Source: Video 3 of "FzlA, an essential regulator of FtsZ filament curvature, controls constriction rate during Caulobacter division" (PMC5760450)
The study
The authors ask what FzlA, a protein already known to bind the tubulin-like division protein FtsZ, does in bacterial cell division. They make point mutants of FzlA, test the purified proteins with FtsZ, and study strains in which a mutant allele replaces the normal gene.

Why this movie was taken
It is one of four matching timelapses (wild type and three fzlA mutants) used to follow growth and division of single cells. By its number and file order, this one is the strain fzlA-NH2 (R140D E141K), carrying the mutant allele as its only copy of fzlA. Cells were synchronized by isolating swarmer cells, then placed on a 1% agarose pad made with PYE medium. Single panel, phase contrast, 100x objective; cells appear dark on grey, with no fluorescent marker. One frame every 5 min, played at 8 fps (2400x). The methods state 3 h of imaging, but the file has 55 frames, so the total duration is unsure. No clock or scale bar is visible in the frames seen.

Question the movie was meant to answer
How do cells of this strain grow, change shape and divide over time?

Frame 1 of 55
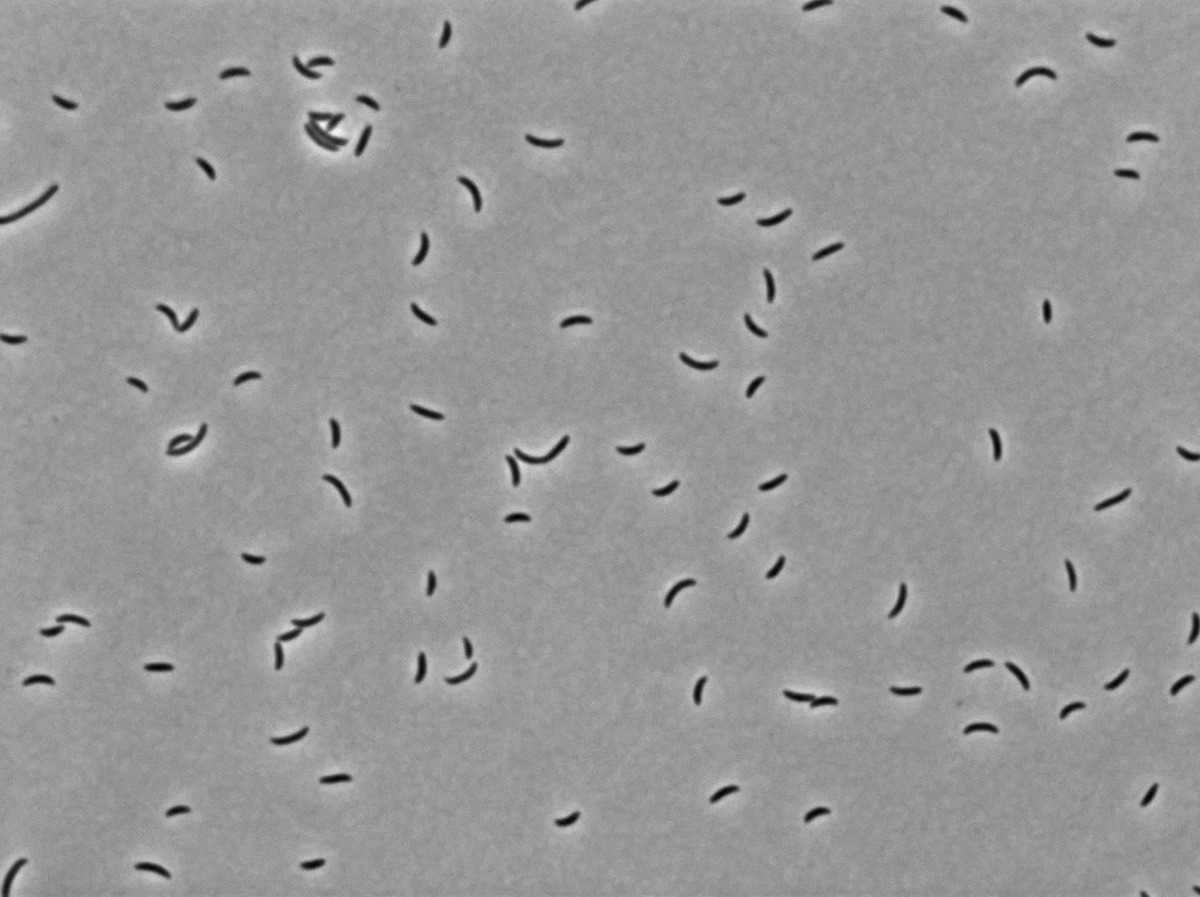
Each dark crescent is a *Caulobacter* cell, curved because crescentin filaments along one side of the envelope bias wall growth. In wild-type *Caulobacter*, a newborn swarmer is held in G1, then sheds its flagellum, builds a stalk and starts replicating its chromosome. As MipZ gradients clear FtsZ from the poles, FtsZ assembles near midcell and recruits the enzymes that build new septal wall, so the cell elongates, pinches and separates into a longer stalked cell and a shorter swarmer. FzlA binds FtsZ filaments and, in purified systems, curves them. These cells carry only the R140D E141K version, so the movie asks whether they still constrict on time, at normal speed and in the right place.

The population now looks mostly early in the cycle: most cells are short, singly curved and without a clear waist, as expected after swarmer isolation. Lengths vary, though. Several crescents are about twice as long as the shortest cells, and one at the field edge is longer still. These may be cells that escaped synchronization, or the product of late division in this mutant; one frame cannot separate the two. The few touching cells may simply have landed together. Phase contrast shows the cell bodies, but not FtsZ or FzlA, so growth and constriction will be the readout.

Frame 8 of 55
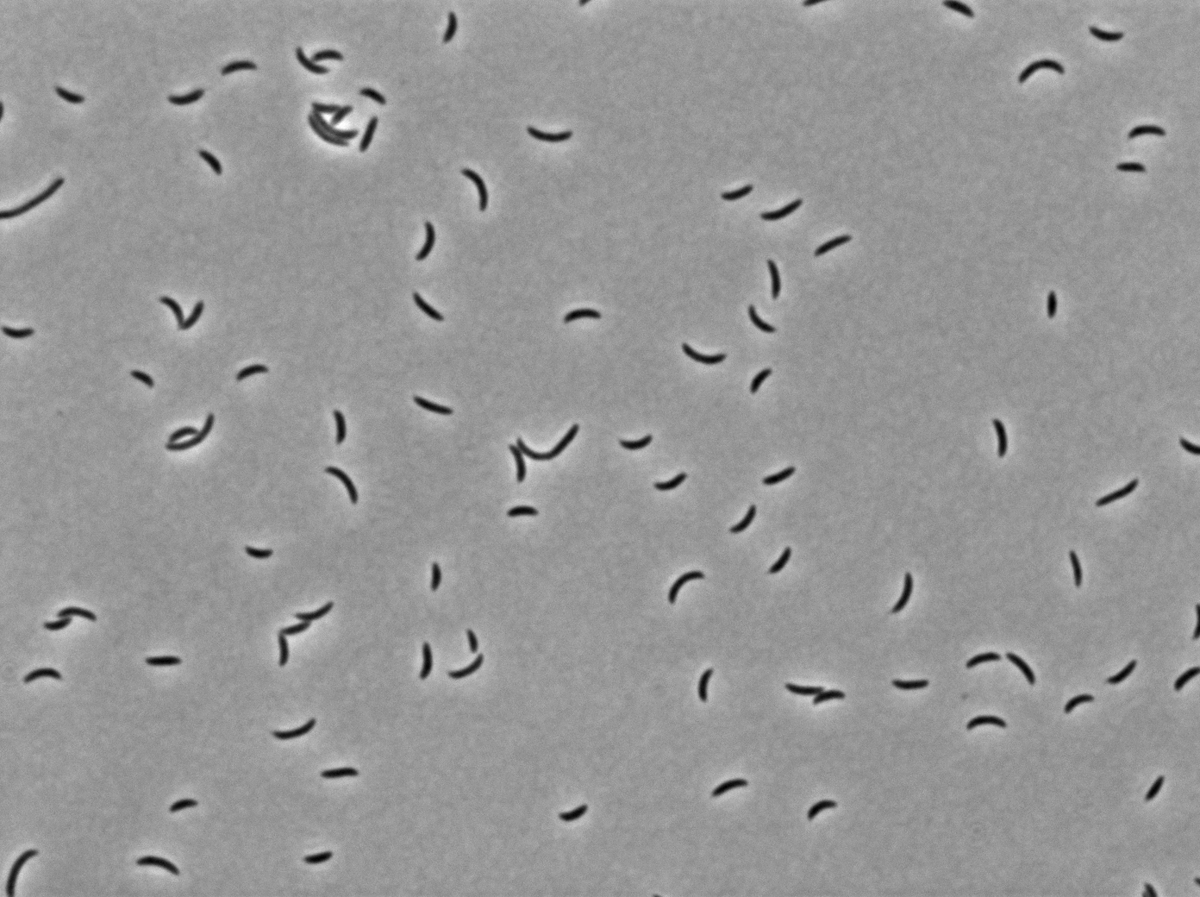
Over these 35 minutes the cells mostly elongate, and no clear division is visible: isolated cells stay single, most gaining roughly 12 to 17% in length at nearly constant width. Short newborns and long crescents both extend, gradually from frame to frame, so envelope synthesis and general metabolism are working in this strain. The cells keep their curvature as they lengthen, consistent with an intact crescentin-biased wall. Growth is not quite normal, though: in the matching wild-type movie the cells gain about 17% in the same time, against about 14% here.

In wild-type *Caulobacter*, swarmers first insert wall material along the cell body, then concentrate growth near midcell once FtsZ assembles there. The short cells are probably passing through this swarmer-to-stalked transition, though outlines alone cannot locate insertion, and no stalk is resolved. Their lack of division is therefore expected this early. The longer cells are more informative: they keep growing without separating, which somewhat weakens the idea that they were simply escapees about to divide. Slow or late constriction would fit. Slower growth probably contributes, but the difference is small.

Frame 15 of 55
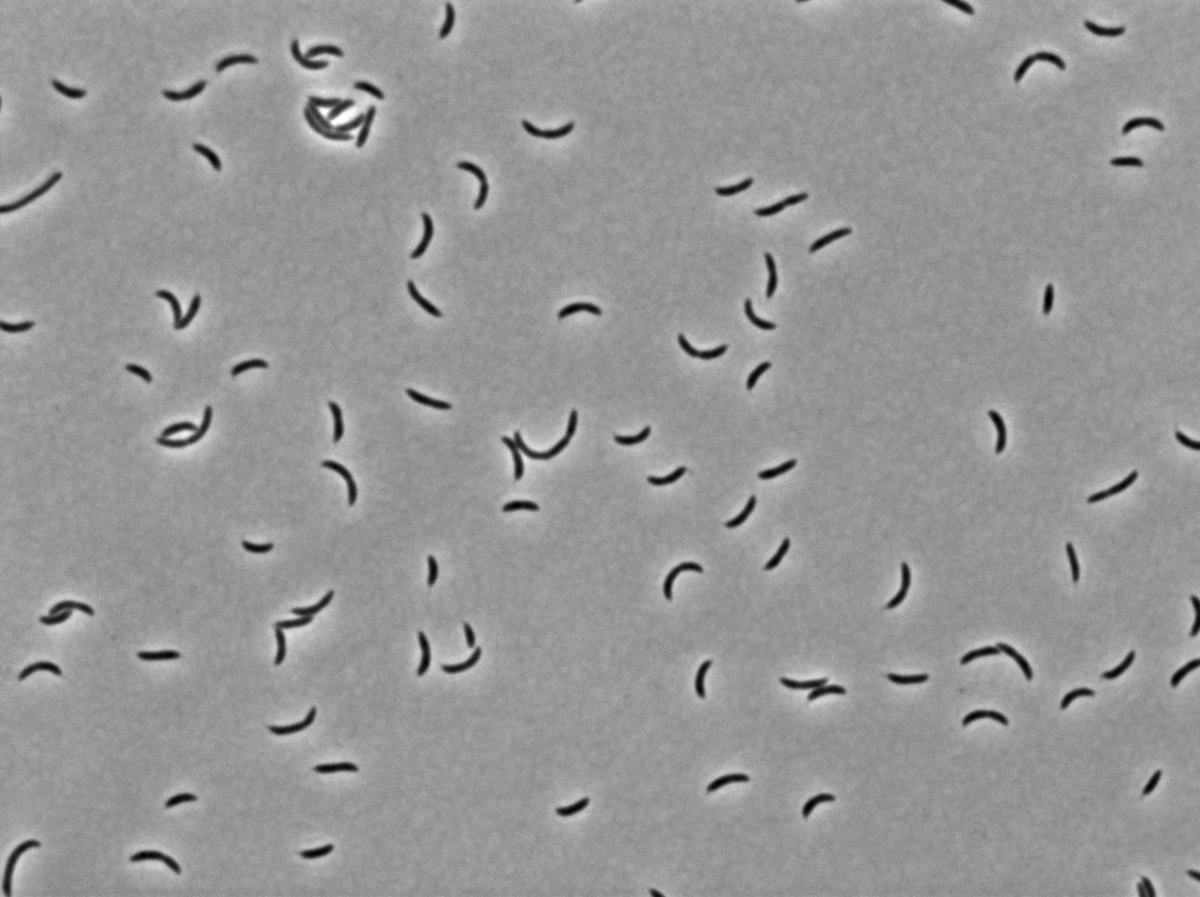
Some of the longer cells now appear to be starting constriction: a shallow waist has emerged near midcell, clearest in the long, nearly straight cell of the loose group right of centre and fainter in a few strongly curved crescents. Both halves stay joined, and no convincing separation is visible by about 70 minutes. FtsZ can therefore probably still assemble near midcell with the mutant FzlA and direct inward wall synthesis, since a local narrowing implies new wall is being built inward there.

Meanwhile the whole population keeps elongating, typically by roughly another 20%, without obvious widening. Many short cells remain smooth, and waists go with length, as expected if the short cells started as younger swarmers. Only about a fifth of isolated cells have a clear waist at this point, against about half in the matching wild-type movie. The strain is therefore behind, which could mean later initiation, slower deepening or simply slower growth. How long each waist takes to deepen should separate these.

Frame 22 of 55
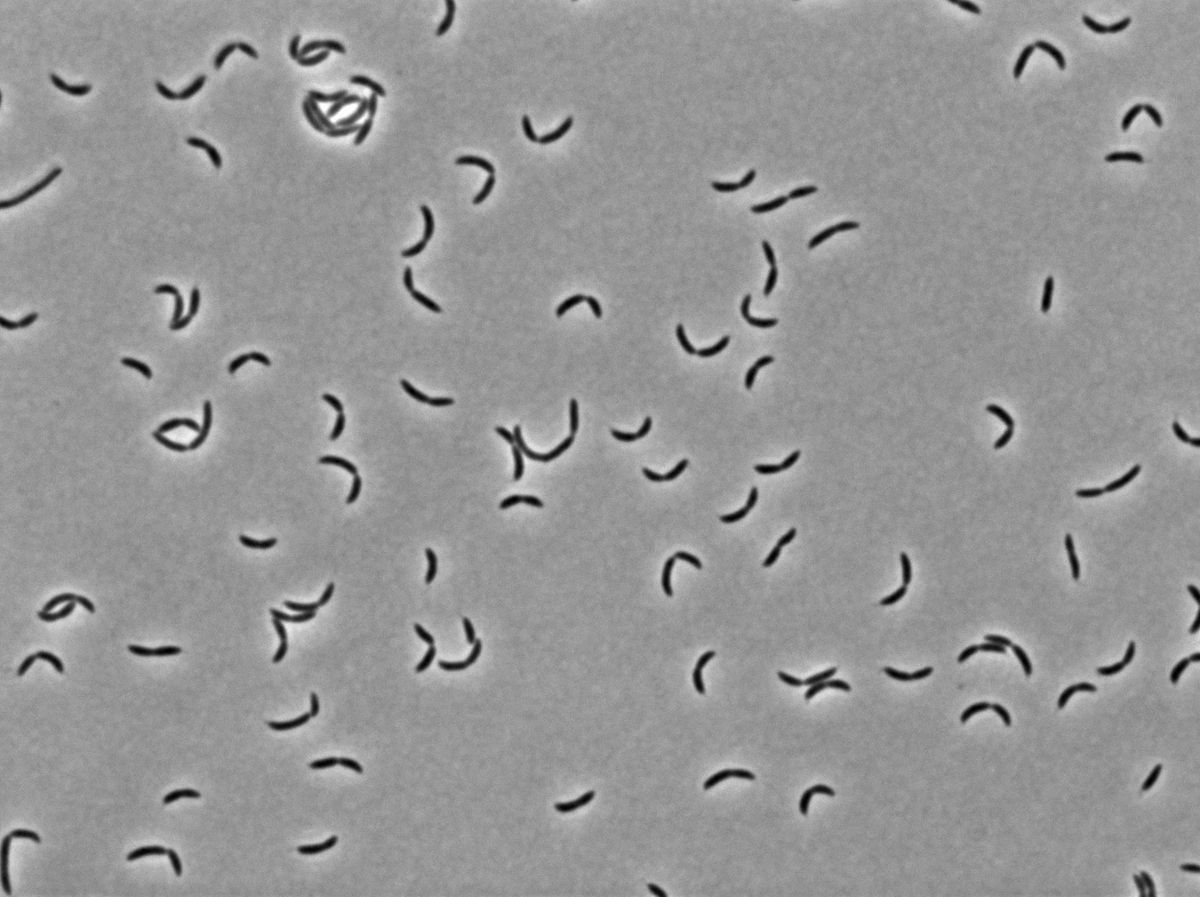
Constriction has spread through most of the population between about 70 and 105 minutes: about three quarters of isolated cells now have a clear waist, usually near midcell. It is deep in only about a third, which fold there into a V while each half keeps its own curve. The septal machinery with mutant FzlA can therefore place a waist and drive it inward. The narrowed envelope probably acts as a hinge, with the elongating halves pivoting against the agarose; one short cell has even kinked into an S.

A few pairs look joined by only a thin bridge, or already parted. Phase contrast cannot say whether the cytoplasm is still continuous, so I would call them late-stage rather than divided. The long straight cell already notched at 70 minutes is only now nearly pinched through, so its constriction took at least about 35 minutes. In the matching wild-type movie most cells have a deep waist by 105 minutes and several sisters already overlap. Nearly as many mutant cells have begun narrowing, so slow deepening, more than a failure to start, seems to hold this strain back. The shortest cells still only elongate, probably because they were younger, while a few long ones also lack a clear waist, so timing varies.

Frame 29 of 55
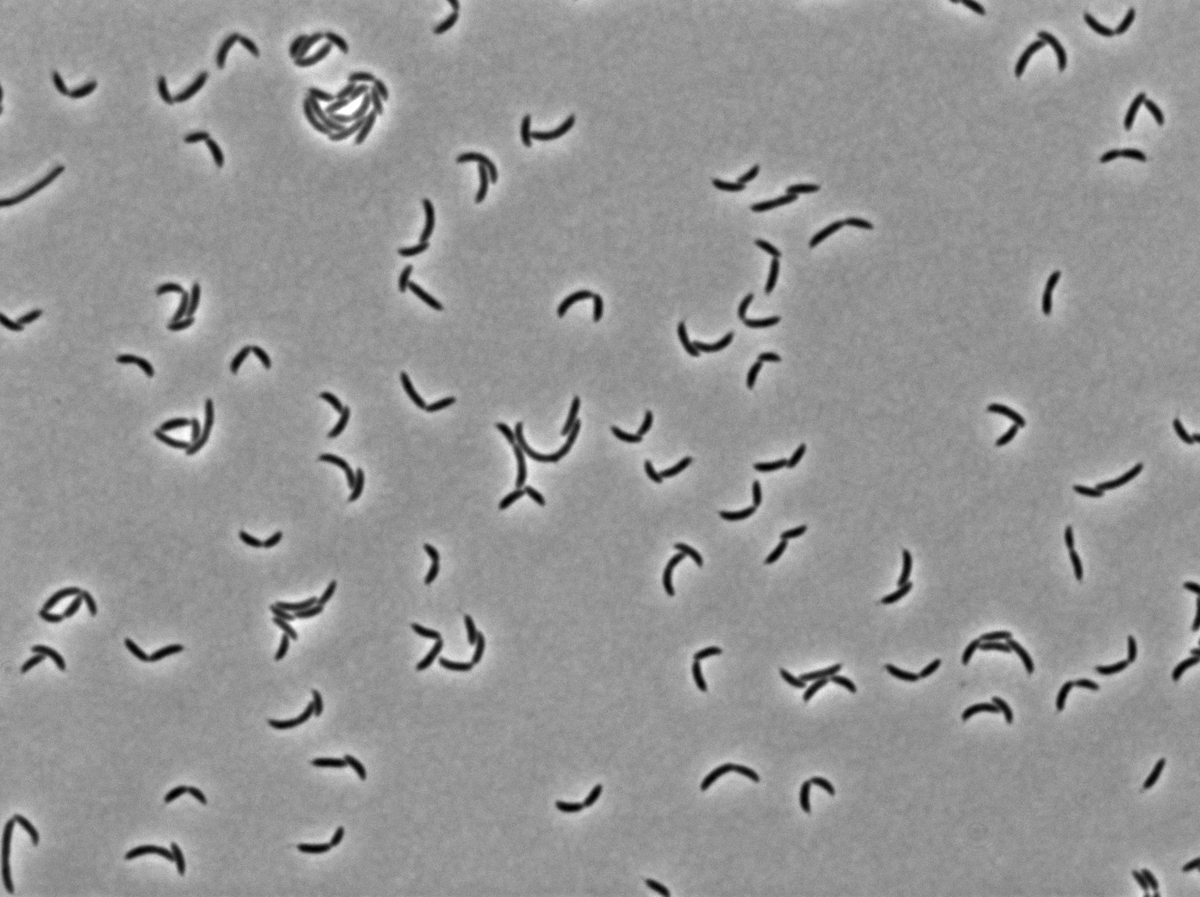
Division is now finishing across much of the population between about 105 and 140 minutes: many constricted pairs have come apart, so the mutant FzlA supports not just a waist but complete septation. Release is quicker than constriction. Waists deepen over many frames, yet several hooked cells, including one below the crowded ring, go from end-to-end to overlapping daughters within one or two frames. The outer, old poles barely move while the freed new poles slip past each other into T shapes or side-by-side pairs. Probably the daughters keep elongating against agarose friction, and losing the septal tether lets them slide.

The long straight cell notched at 70 minutes now has offset halves, so it too has probably divided. Several daughter pairs are unequal in length, in line with *Caulobacter*'s asymmetric division. Pairs still meeting tip to tip remain ambiguous. Short, late cells are now pinching, while a few, including a long one at the field edge, still show no clear waist.

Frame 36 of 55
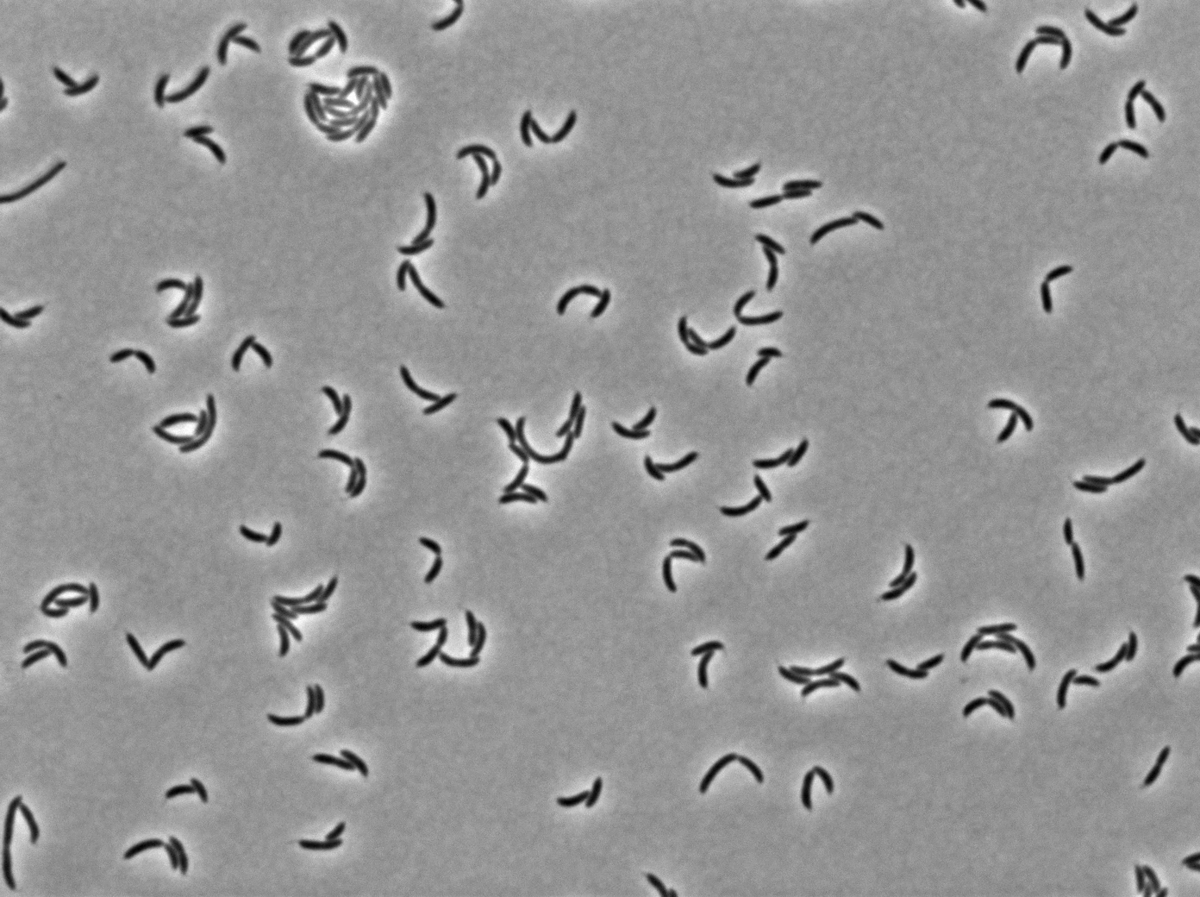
Most of the population has now moved from finishing septation to growing as separate daughters, and the earliest families are starting again. Between about 140 and 175 minutes, sister cells slide further past each other: end-to-end or T-shaped pairs become overlapping or side by side. The daughters lengthen, and cells in the crowded ring fill much of its central gap. This supports the earlier idea that elongation against the agarose drives the sliding once the septal tether is lost. Smaller daughters stay beside their sisters, so any motile swarmers are probably trapped under the pad.

The late cells are catching up. One isolated short cell folds from a gentle crescent into a right-angled L over this interval, its midcell narrowing to a thin bridge or a complete break. The long cell at the left edge shows no waist, and its visible part hardly lengthens at all. It is therefore an outlier in growth as well as division, unless it is extending outside the field.

Second-round waists now appear in several families that divided early: one sister, usually the longer, narrows and bends sharply where it slides along the other. In wild type, stalked daughters restart replication at once while swarmers wait in G1, so an earlier second constriction in the larger daughter is what that would predict.

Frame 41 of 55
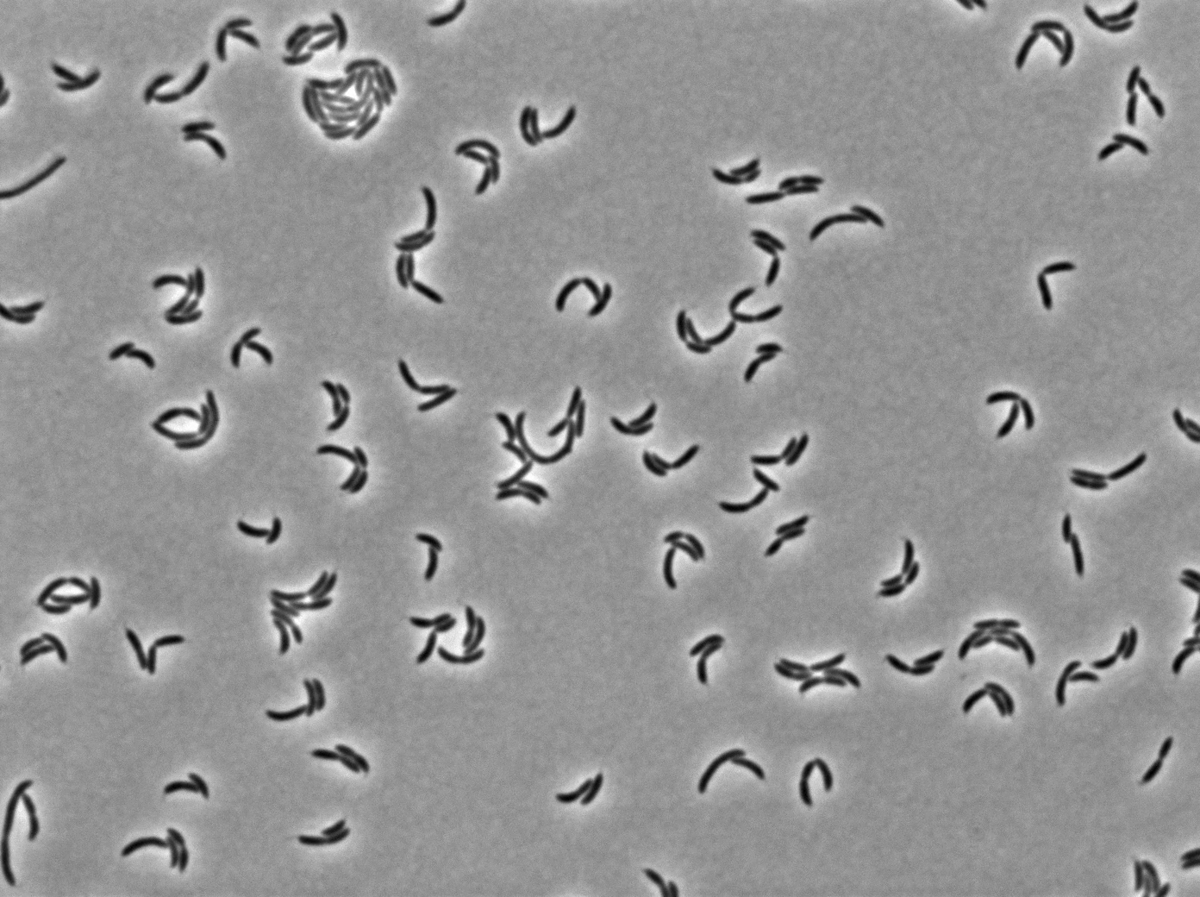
More daughter cells now go through a second round of division while the last first-round pairs separate. Between about 175 and 200 minutes many families read as three bodies, often two short cells lying side by side next to one longer cell, and a few curved daughters have a new notch or break at the bend. Several of these triplets descend from a single isolated founder, so they are products of two divisions and not cells that landed together. In the matching wild-type movie comparable triplets are already present at about 140 minutes, so this strain reaches the same stage later.

One sister dividing before the other fits *Caulobacter*'s unequal cell cycles, in which the stalked daughter skips the G1 wait. Without visible stalks, though, I cannot identify which sister divided.

Late first divisions continue too: several V-shaped pairs slip past each other at the apex, and a short straight cell near the lower right edge has deepened its waist. The long left-edge cell still shows none.

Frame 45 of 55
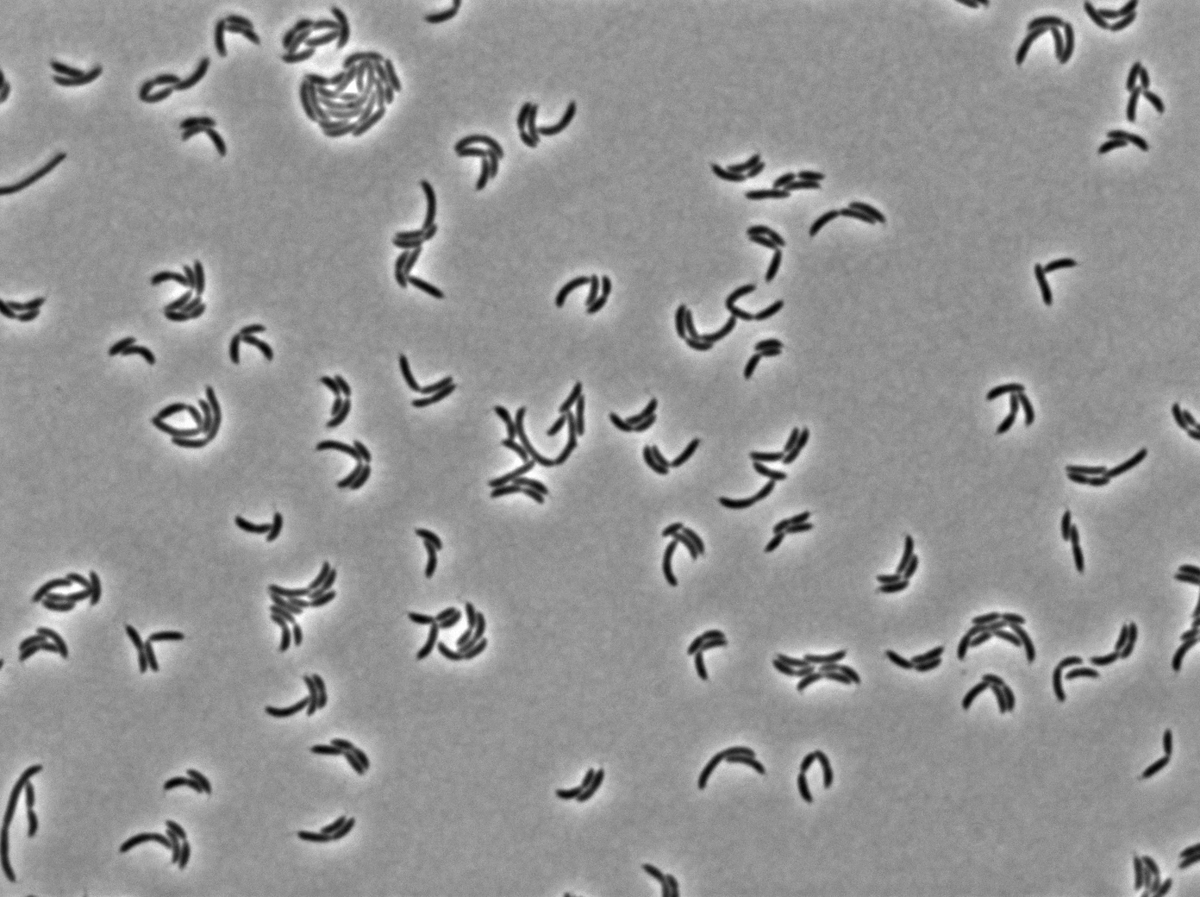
Second-round division continues over these 20 minutes, but gradually: most families keep the same number of visible bodies while sisters lengthen and slide further alongside one another. In the arch-shaped family near the lower edge, one arm now seems notched, while the other stays smooth. The shorter sister beside the very long cell at the lower left also narrows clearly at its middle. Sisters out of step with each other again fit *Caulobacter*'s unequal cell cycles, though stalks are still not resolved.

The late first-round cells show the end of septation most clearly. The short, straight cell near the lower right edge bends progressively into an open V at its waist, so its thinned septum probably now acts as a hinge, or has already parted. This cell is late mainly because it started late: it gained only about 15% in area over the first 90 minutes. An isolated L-shaped pair starts to slip past its shared corner, suggesting that its tether has been cut.

The long cell at the left edge still lacks a clear waist while its neighbours divide. Its visible part has also barely extended, so arrested growth could explain it as well as failed constriction. Growth or a waist outside the field is possible too.

